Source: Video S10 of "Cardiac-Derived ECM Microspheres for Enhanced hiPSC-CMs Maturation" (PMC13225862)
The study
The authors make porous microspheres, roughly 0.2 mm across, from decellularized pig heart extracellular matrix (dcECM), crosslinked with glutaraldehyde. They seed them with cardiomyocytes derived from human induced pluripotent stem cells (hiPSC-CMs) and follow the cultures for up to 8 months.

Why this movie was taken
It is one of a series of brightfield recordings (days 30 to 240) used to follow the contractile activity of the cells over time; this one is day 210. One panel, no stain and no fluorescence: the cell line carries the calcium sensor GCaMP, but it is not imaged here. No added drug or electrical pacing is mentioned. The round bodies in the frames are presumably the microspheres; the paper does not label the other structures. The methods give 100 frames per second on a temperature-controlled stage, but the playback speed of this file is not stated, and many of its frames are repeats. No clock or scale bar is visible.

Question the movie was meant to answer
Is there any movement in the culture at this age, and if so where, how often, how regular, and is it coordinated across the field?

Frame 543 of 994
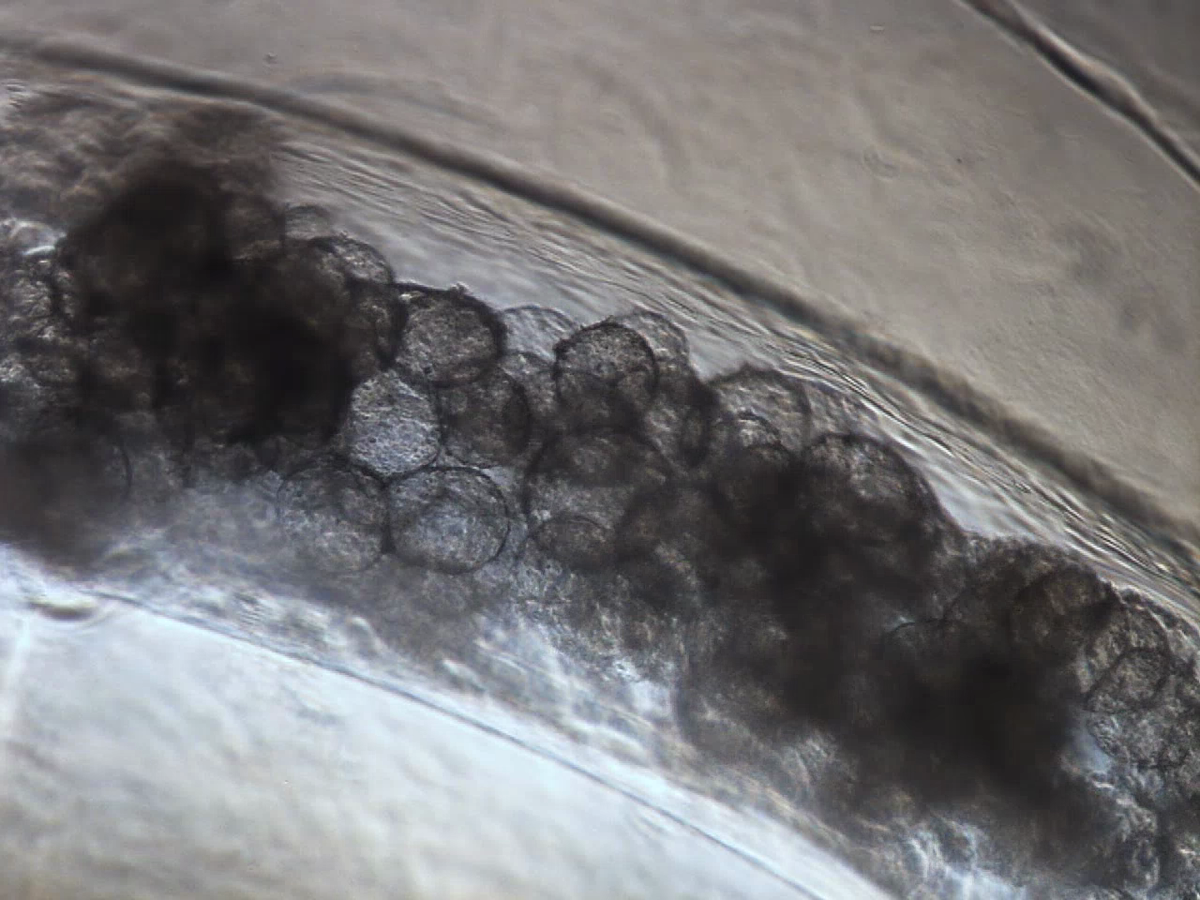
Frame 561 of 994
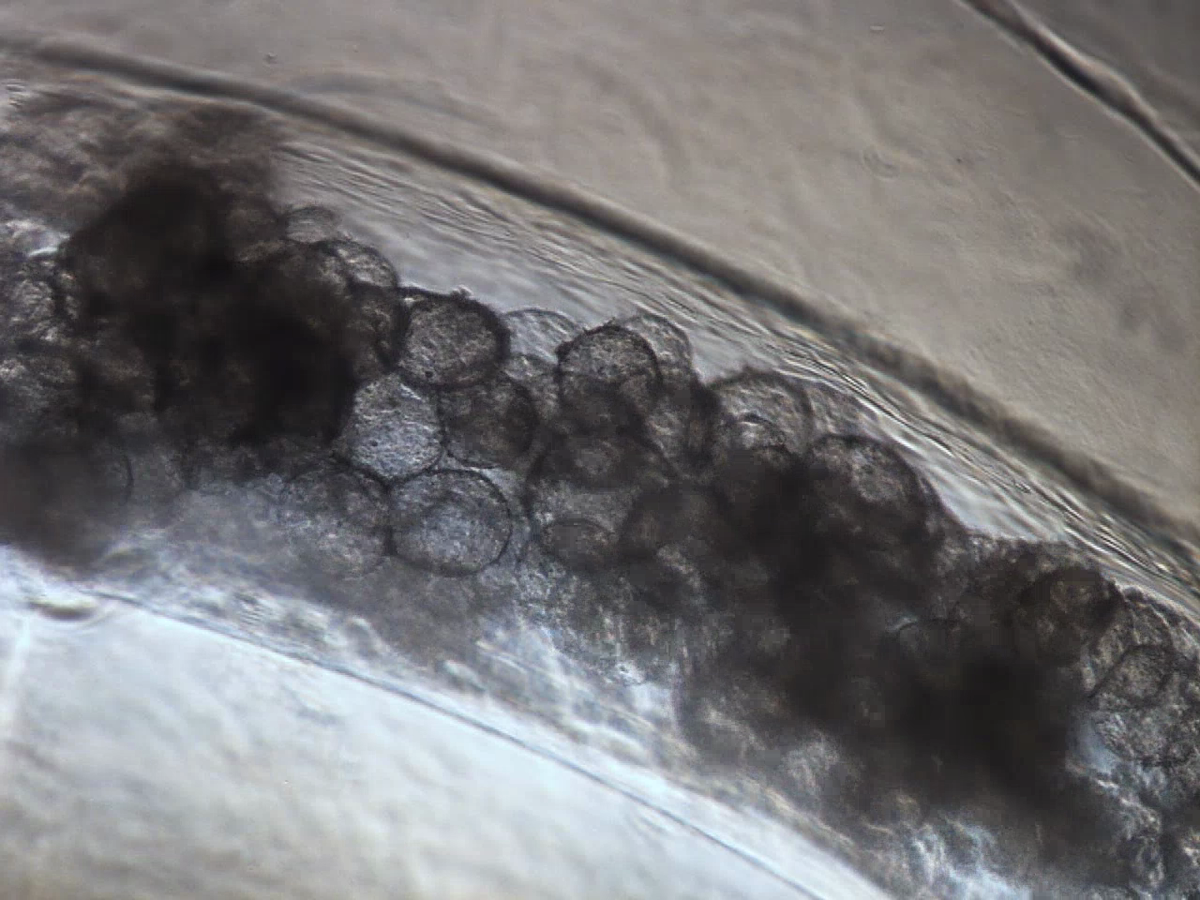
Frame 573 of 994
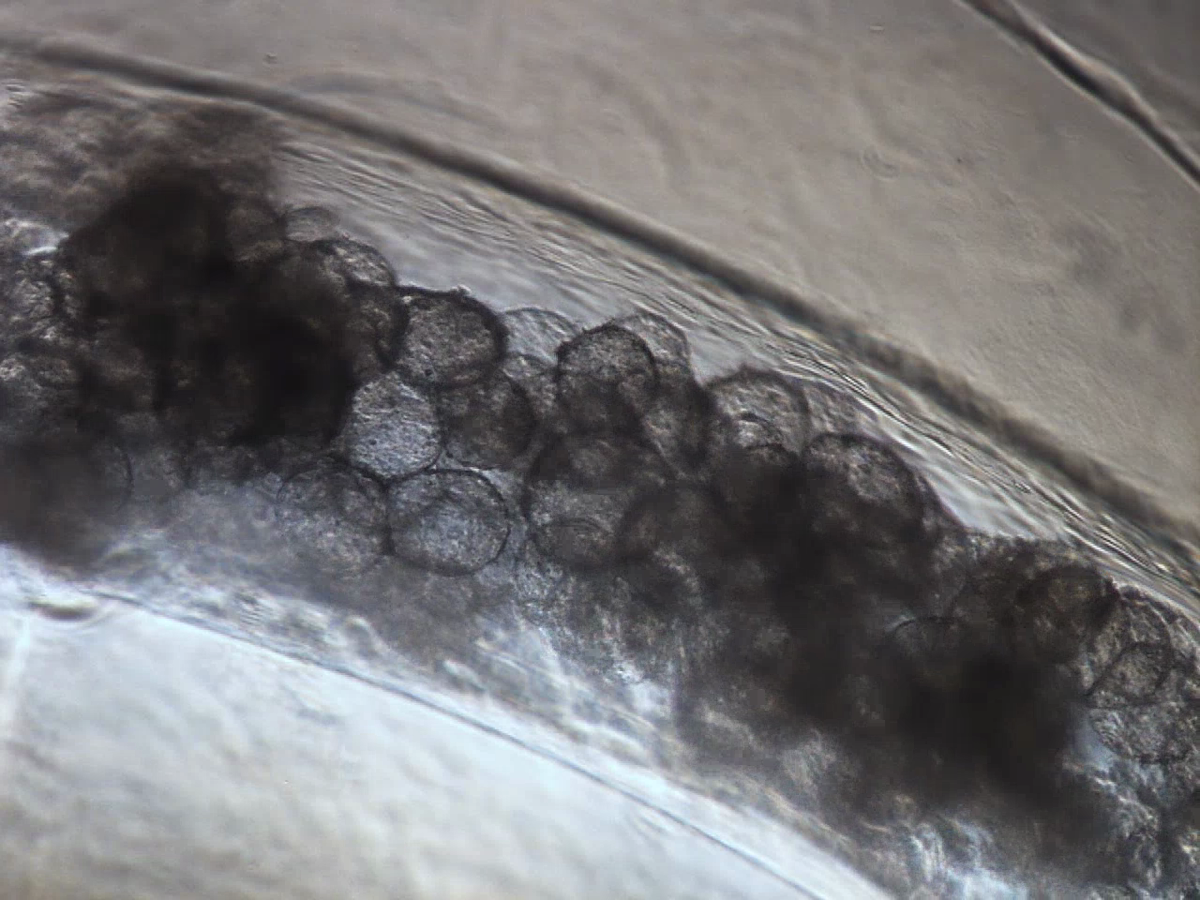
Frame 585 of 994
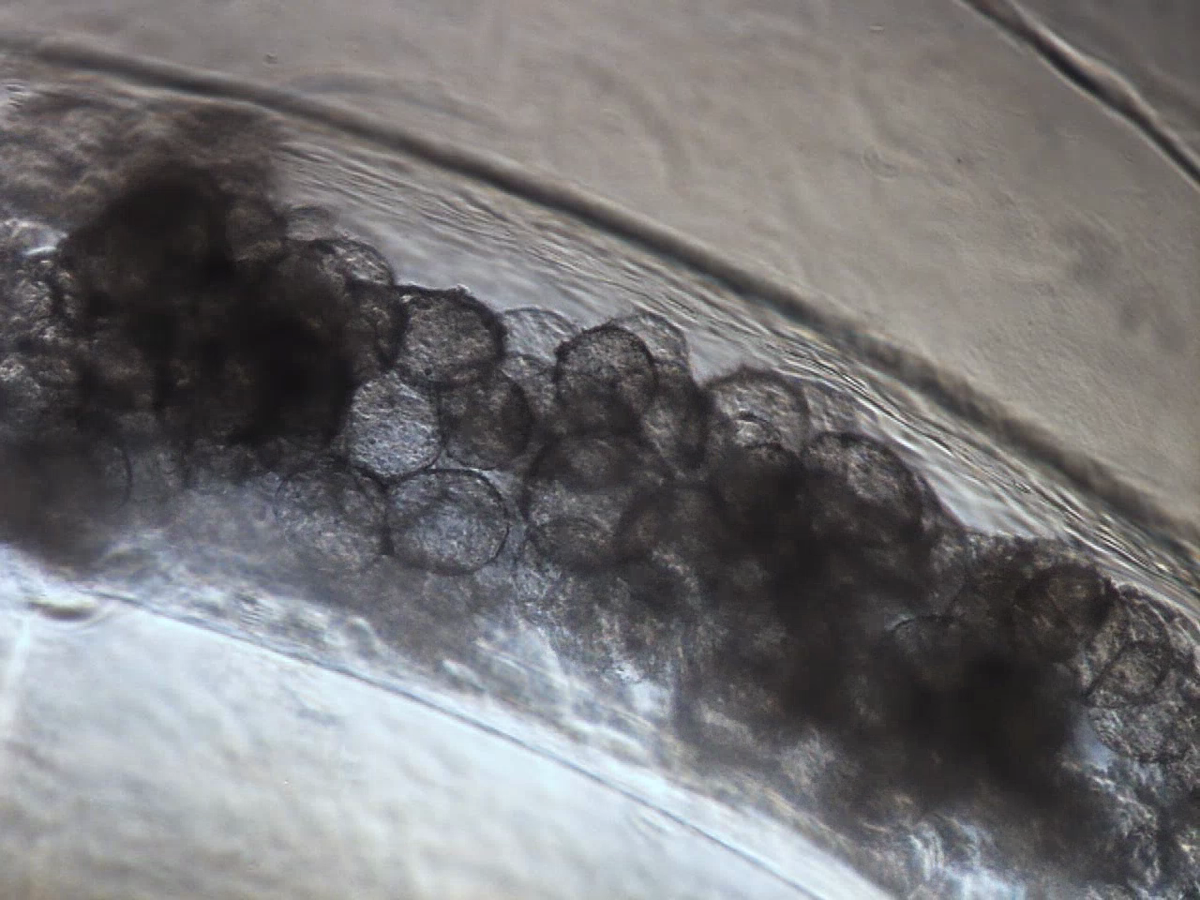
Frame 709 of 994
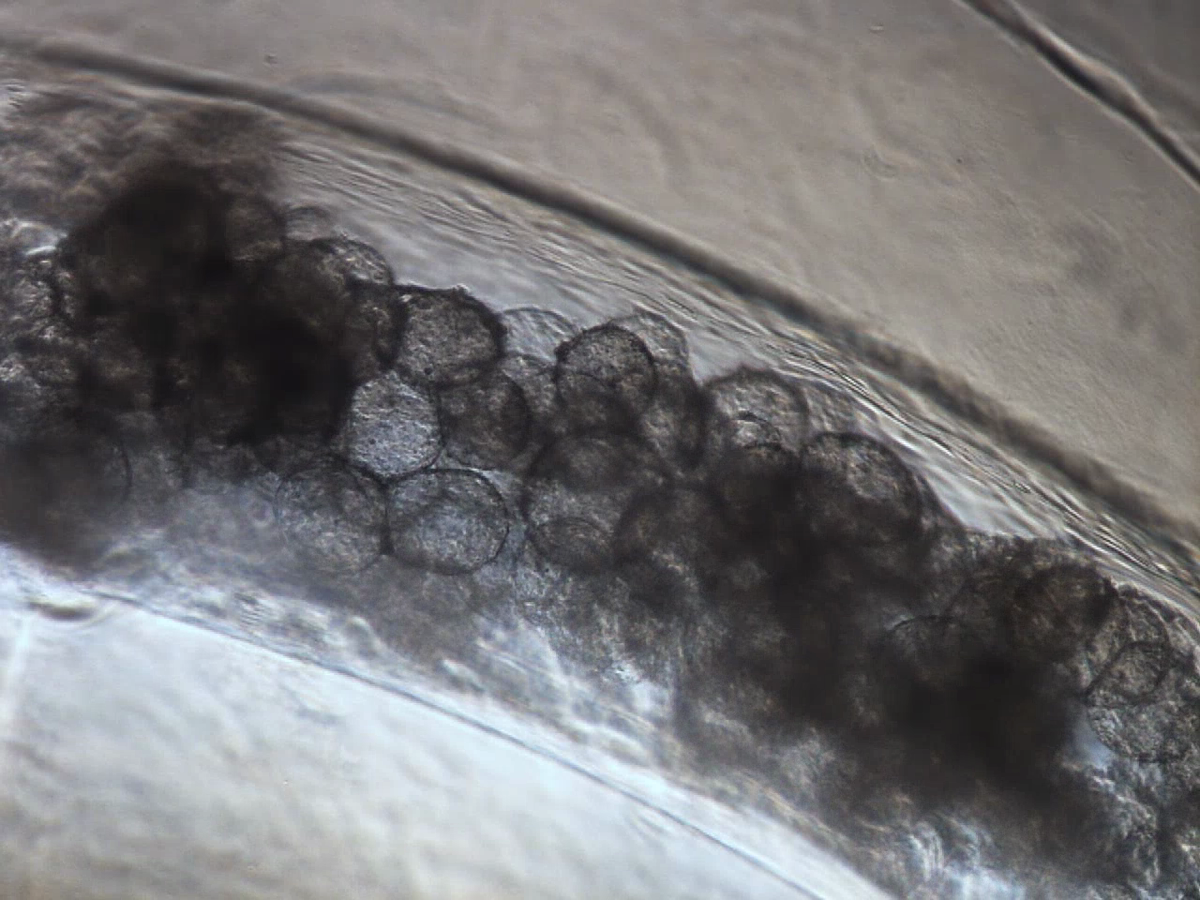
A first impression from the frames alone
Each beat opens with a sideways swing in opposite directions before the strip is pulled lengthwise. Seen: at frames 235, 535 and 817 the right-end spheres jump toward the concave side. Early in the beat (by 247, and at 535 and 817) the middle spheres swing toward the convex side. Only at the next pictures (about 259, 549, 829) are both displaced mainly along the strip toward the right end. The same order in three beats argues against chance or compression. Inference: the strip first bends or rotates about the right-hand dense mass and is then towed. This could mean an off-axis force source, a pivot where the mass is anchored, or two cell groups with different directions of pull firing slightly apart. The last reading would be a hidden two-step activation and is the one worth testing.

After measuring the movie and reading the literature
Heart-cell strip swings sideways, then slides lengthwise
In 3 of 3 beats of one recording, the right end and middle of a strip of heart cells on beads first swing to opposite sides, then the strip slides lengthwise and returns by a different route; why is not yet tested.

What is untested comes first: nothing here shows why the strip moves as it does. That needs calcium onsets in this strip, full-rate frames and a view past the right edge, none of which these files contain.

What is seen is clear. In 3 of 3 beats the opening picture shows the right-end spheres moving toward the concave side (11/11, 11/12 and 11/13 patches) and the middle toward the convex side (32/38, 40/40, 35/37), with no patch beyond noise going the other way. Rotating the chosen strip axis by 15 degrees or taking another resting picture for beat 1 does not change this. The change of sign lies at the right-hand dense mass. Noise is about 0.1 px and the swings are 0.7-3.6 px. Next, the strip slides 4-7 px along itself toward the right end, and in the fall the right end is displaced almost purely lengthwise. Paths therefore form loops.

The first reader's sharp division into two phases is too strong. The middle is still displaced sideways at the peak, and beat 2's opening picture already contains lengthwise motion at the right end. Across all moving patches the turn is modest, with medians of 18-31 degrees, and one pattern of motion explains 85% of the variance. Beat 1 follows a small shift of the whole strip, so its turning angles depend on the resting picture (34 of 80 or 78 of 82 patches above 45 degrees).

My preferred reading, at even odds, is that two stretches of the linked strip pull in sequence, the second partly beyond the frame. A single contraction with viscoelastic lag around a hinge is a serious rival: similar conserved loops occur on whole hearts and were ascribed to viscoelasticity. Two independent cell groups are possible but have no direct support.

Only one of three other movies, day 180, could be compared; it shows turning paths but not this bend. The finding is thus about one strip.

The source paper calls these beats synchronized from mean intensity in fixed regions, and neither Figure 6 nor the text gives direction or sub-beat order. The nearest known work found contraction starting at multiple sites in hiPSC-CM sheets despite one-way electrical spread. What is left as new is this particular swing-then-slide in a microsphere strip: a new case of a known kind, and a reason to map calcium in such strips.

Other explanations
1. One near-synchronous contraction with viscoelastic lag, a hinge at the dense mass and unequal stiffness: about 35%. For: sign change at the mass; 85% of variance in one pattern; conserved loops in whole hearts ascribed to viscoelasticity; most large-amplitude patches turn modestly. Against: right-end turn of 51-78 deg in 3 of 3 beats (beat 1 smaller with the other baseline, not recomputed by region), opening field nearly unrelated to the falling field in 2 of 3. No mechanical model was run.
2. Tilt or depth motion in projection: about 10% as main cause, possible contributor. For: thick 3D tissue. Against: patches stay well correlated. Not testable in one focal plane.
3. Artefact (frame blending, compression, stage motion, row read-out): about 5%. Against: blending gives straight paths; background under 0.3 px; 3 of 3 beats. Row-wise read-out could alter relative timing between upper and lower patches and was not testable.
4. Two independent pacemakers or uncoupled groups, the first reader's favoured test: under 10%, part of the 50% above. Against: same order in 3 of 3 beats. No direct evidence for it.

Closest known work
Nearest: PMC7511828 (passages opened): hiPSC-CM sheets with motion vectors plus field potentials; one-way electrical spread, contraction starting at multiple sites, relaxation from the centre, possible passive stretch. Same: direction and order of motion differ in space within a beat. Left as new: the opposite sideways swing and lengthwise slide of a curved microsphere strip, in one recording.
PMC6895104 (passages opened): ordered contraction origins in beating cardiomyocyte tissue; no such two-direction sequence in the passages read.
PMC5387404 (passages opened): conserved contraction-relaxation loop on beating hearts, ascribed to viscoelasticity; supports rival 1.
PMC10716988 (passages opened): early shortening then rebound stretch in dyssynchronous ventricles; organ-level analogue.
PMC7070090 (passages opened): circulating waves in hiPSC-CM rings; electrical, not this motion.
PMC10643565 (passages opened): contraction readout depends on depth and angle; supports rival 2.

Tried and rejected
Stage drift: background static. Blended frames: cannot give turned paths. Axis choice: +-15 deg does not change the swing. Rigid turn of the whole strip: sideways motion peaks in the middle spheres and fades leftwards. Claim of a leftward start everywhere: dropped, depends on the beat-1 baseline and holds for half the left patches in beat 2. Claim that the tow is uniform: dropped. S8 and S11 as ordered comparisons: too few pictures. First tracking script ran out of memory, rerun. Loop-related searches returned mainly unrelated papers.

